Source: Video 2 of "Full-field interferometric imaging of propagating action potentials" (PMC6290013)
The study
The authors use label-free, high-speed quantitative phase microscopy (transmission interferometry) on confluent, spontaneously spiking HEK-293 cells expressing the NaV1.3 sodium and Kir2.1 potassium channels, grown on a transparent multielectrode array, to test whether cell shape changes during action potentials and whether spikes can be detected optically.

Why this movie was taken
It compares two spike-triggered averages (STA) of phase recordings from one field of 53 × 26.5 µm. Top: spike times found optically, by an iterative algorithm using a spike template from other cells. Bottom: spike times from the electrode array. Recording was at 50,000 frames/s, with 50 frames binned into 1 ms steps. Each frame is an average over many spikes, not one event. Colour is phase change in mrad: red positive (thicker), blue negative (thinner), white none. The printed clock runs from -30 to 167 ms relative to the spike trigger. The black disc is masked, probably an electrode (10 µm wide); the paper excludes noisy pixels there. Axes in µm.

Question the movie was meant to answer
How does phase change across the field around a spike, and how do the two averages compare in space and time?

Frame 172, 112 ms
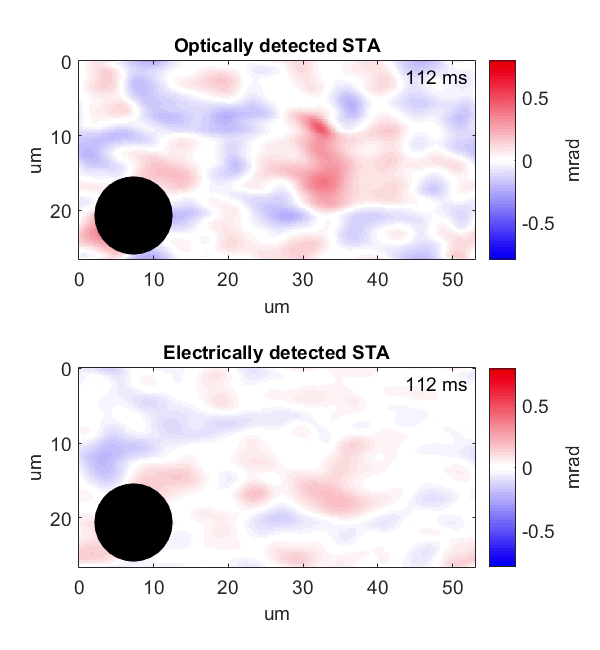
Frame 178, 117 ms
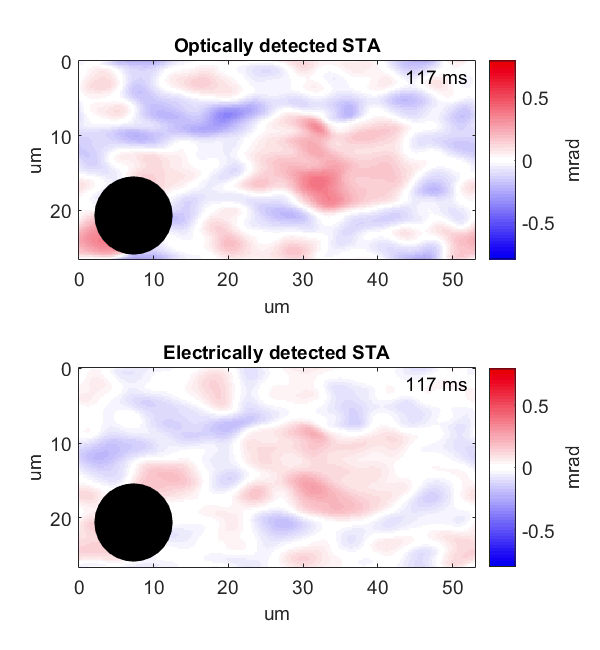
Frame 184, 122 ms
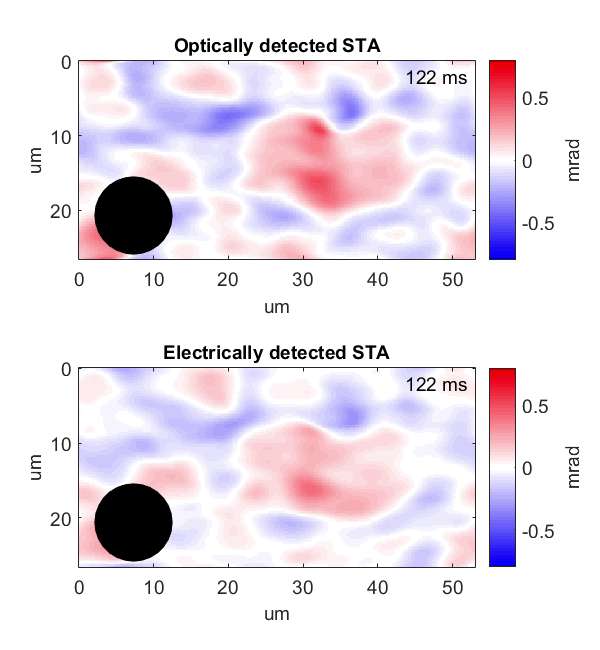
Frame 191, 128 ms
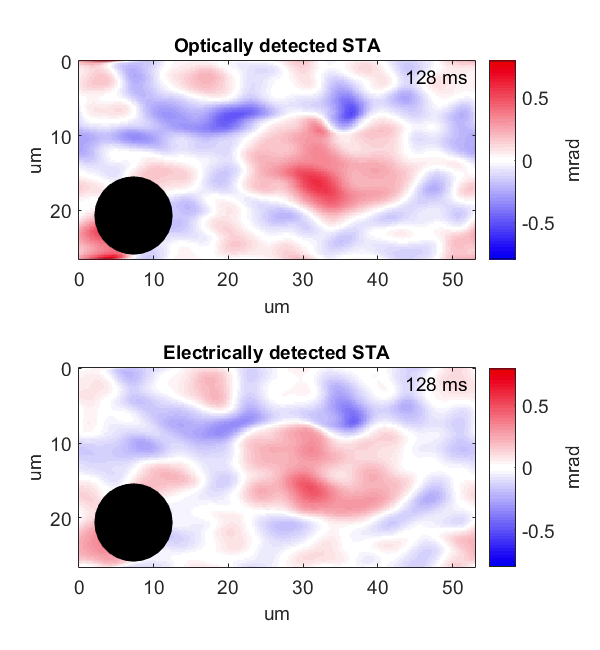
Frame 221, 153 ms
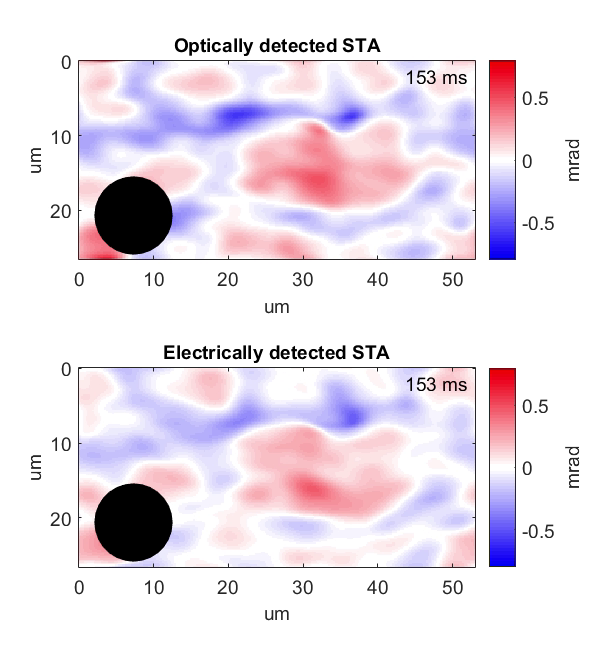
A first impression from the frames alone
The spike pattern returns about 120 ms after the trigger in both averages. Seen: after near-complete recovery at about 90-100 ms, thickened area, notch and band rebuild together from 105-112 ms and peak near 128 ms at close to the first height (about 0.6 mrad optical, 0.5 electrical). The rise is slower and the top broader (held to about 145 ms) than the first. Inference: many sweeps contain a second spike at a fairly regular interval (about 8 Hz), with jitter smearing it. This implies a pacemaker or recirculating wave in the sheet, and that the -30 ms reference lies in the tail of an earlier spike. The background mentions spontaneous firing but no rhythm.

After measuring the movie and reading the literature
Second hump is simply the next spike
The cell-thickness pattern that comes back about 120 ms after each averaged spike is best explained as the next beat of a sheet of cells firing about eight times a second, blurred by timing jitter, as the paper says of its sister recording and its stated 120 ms period implies here.

What could not be tested comes first: the raw electrode data are not supplied, so the whole-recording interval histogram and averages of isolated spikes are missing. The conclusion rests on the paper's stated period, its plotted spike train and fits to the averages.

This sheet of HEK cells carries sodium and potassium channels that make it fire on its own. The first reader saw the thickening pattern fade by 90-100 ms and then return. That is correct in both averages, which share one recording. Projected on the first response, the electrical average peaks at 12 ms, falls to 4% at 103 ms and returns to 1.02 at 138 ms; the optical one falls to 12% at 87 ms and returns to 0.92 at 136 ms, with noise of 2-3%. The second electrical rise takes about 18 ms against 9 ms.

The two patterns are alike (correlation 0.91 optical, 0.96 electrical). The notch does not simply rebuild: it is partly filled by a slow residual already in the trough, and reappears when that is subtracted. One optical-only blue spot stays weaker the second time, unexplained.

The best explanation is the next spike. The single-spike waveform of the other movie plus one delayed, blurred copy fits both averages to about 3%, with intervals of 119-121 ms and a second area about equal to the first; no copy leaves 26-32%. This field's plotted train has 34 electrical spikes in 4 s, about 119 ms apart. In the other movie nothing happens near 120 ms and the pattern returns at about 160 ms, under that culture's own second spikes. A fixed rebound would not do this.

Some measurements are less tidy. Fitted jitter (8-12 ms) exceeds the 3 ms spread in the plotted 4 s, perhaps because the rate drifts. The optical fit needs a shortened waveform. An explicit earlier spike did not improve the fit, and only the electrical average drifts before the trigger as a preceding tail should. The -30 ms reference claim is therefore only weakly supported.

The paper already explains this: it says that a window including the following spike shows jitter smearing, plots it in Fig. 1b, and gives a period of about 120 ms for this field with its rhythm in Fig. 3a. Figs 2, 4 and 5 add nothing on it. The drawn Fig. S4 could not be displayed.

Pacemaker or recirculating wave cannot be judged in 53 µm. The 2013 paper that introduced these cells imaged spiral waves and used them to explain beating without pacemakers. The observation is real, its core reading right, and nothing is new beyond a jitter estimate.

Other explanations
1. Mechanical rebound after a single spike: about 2%. For: same spatial pattern. Against: no rebound near 120 ms in Video 1, where the return follows that culture's own later spikes (Fig. 1b); this field's plotted spikes recur every 119 ms.
2. Optical detector imposing periodicity: below 1%. Against: the electrically triggered average shows the hump too. The detector does explain the slower optical first rise (fitted trigger blur 7.5 against 3 ms; lag SD 11.6 ms in the paper).
3. Spliced or looped frames: excluded by regular 1-in-6 frame padding and a different rise and background in the second hump.
4. Drift: explains the filled notch, not the returning pattern.
5. Local pacemaker against recirculating wave: not testable in 53 µm. Published imaging of this kind of cell shows spirals.

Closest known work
PMC6290013 (source, opened): same phenomenon and explanation, plotted for the sister recording, with the period and spike train given for this one. Left over: only a fit of interval and jitter to Video 2.
PMC3877367 (Park et al. 2013, opened at passages): origin of the NaV1.3/Kir2.1 HEK line; about 3 Hz with rate varying with density, waves at about 2 cm/s from spiral sources, said to explain periodic beating without pacemaker cells. Differs: voltage dye and patch clamp, not phase.
PMC3564921 (not opened, abstract opening only): engineered excitable myofibroblasts; different cells.

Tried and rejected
Single-spike model: residual 0.26-0.32, rejected. Explicit preceding spike: slightly worse fit. Fixed area ratios 0.6-0.9 and 1.2: worse. Duplicates: only 1-in-6 padding. Change of shape at the notch: removed by subtracting the trough; weakening of the optical blue spot: not removed. Interval histogram over the whole recording: not possible; 33 intervals read by eye from Fig. 3a instead. Searches gave nothing closer than the two opened papers.

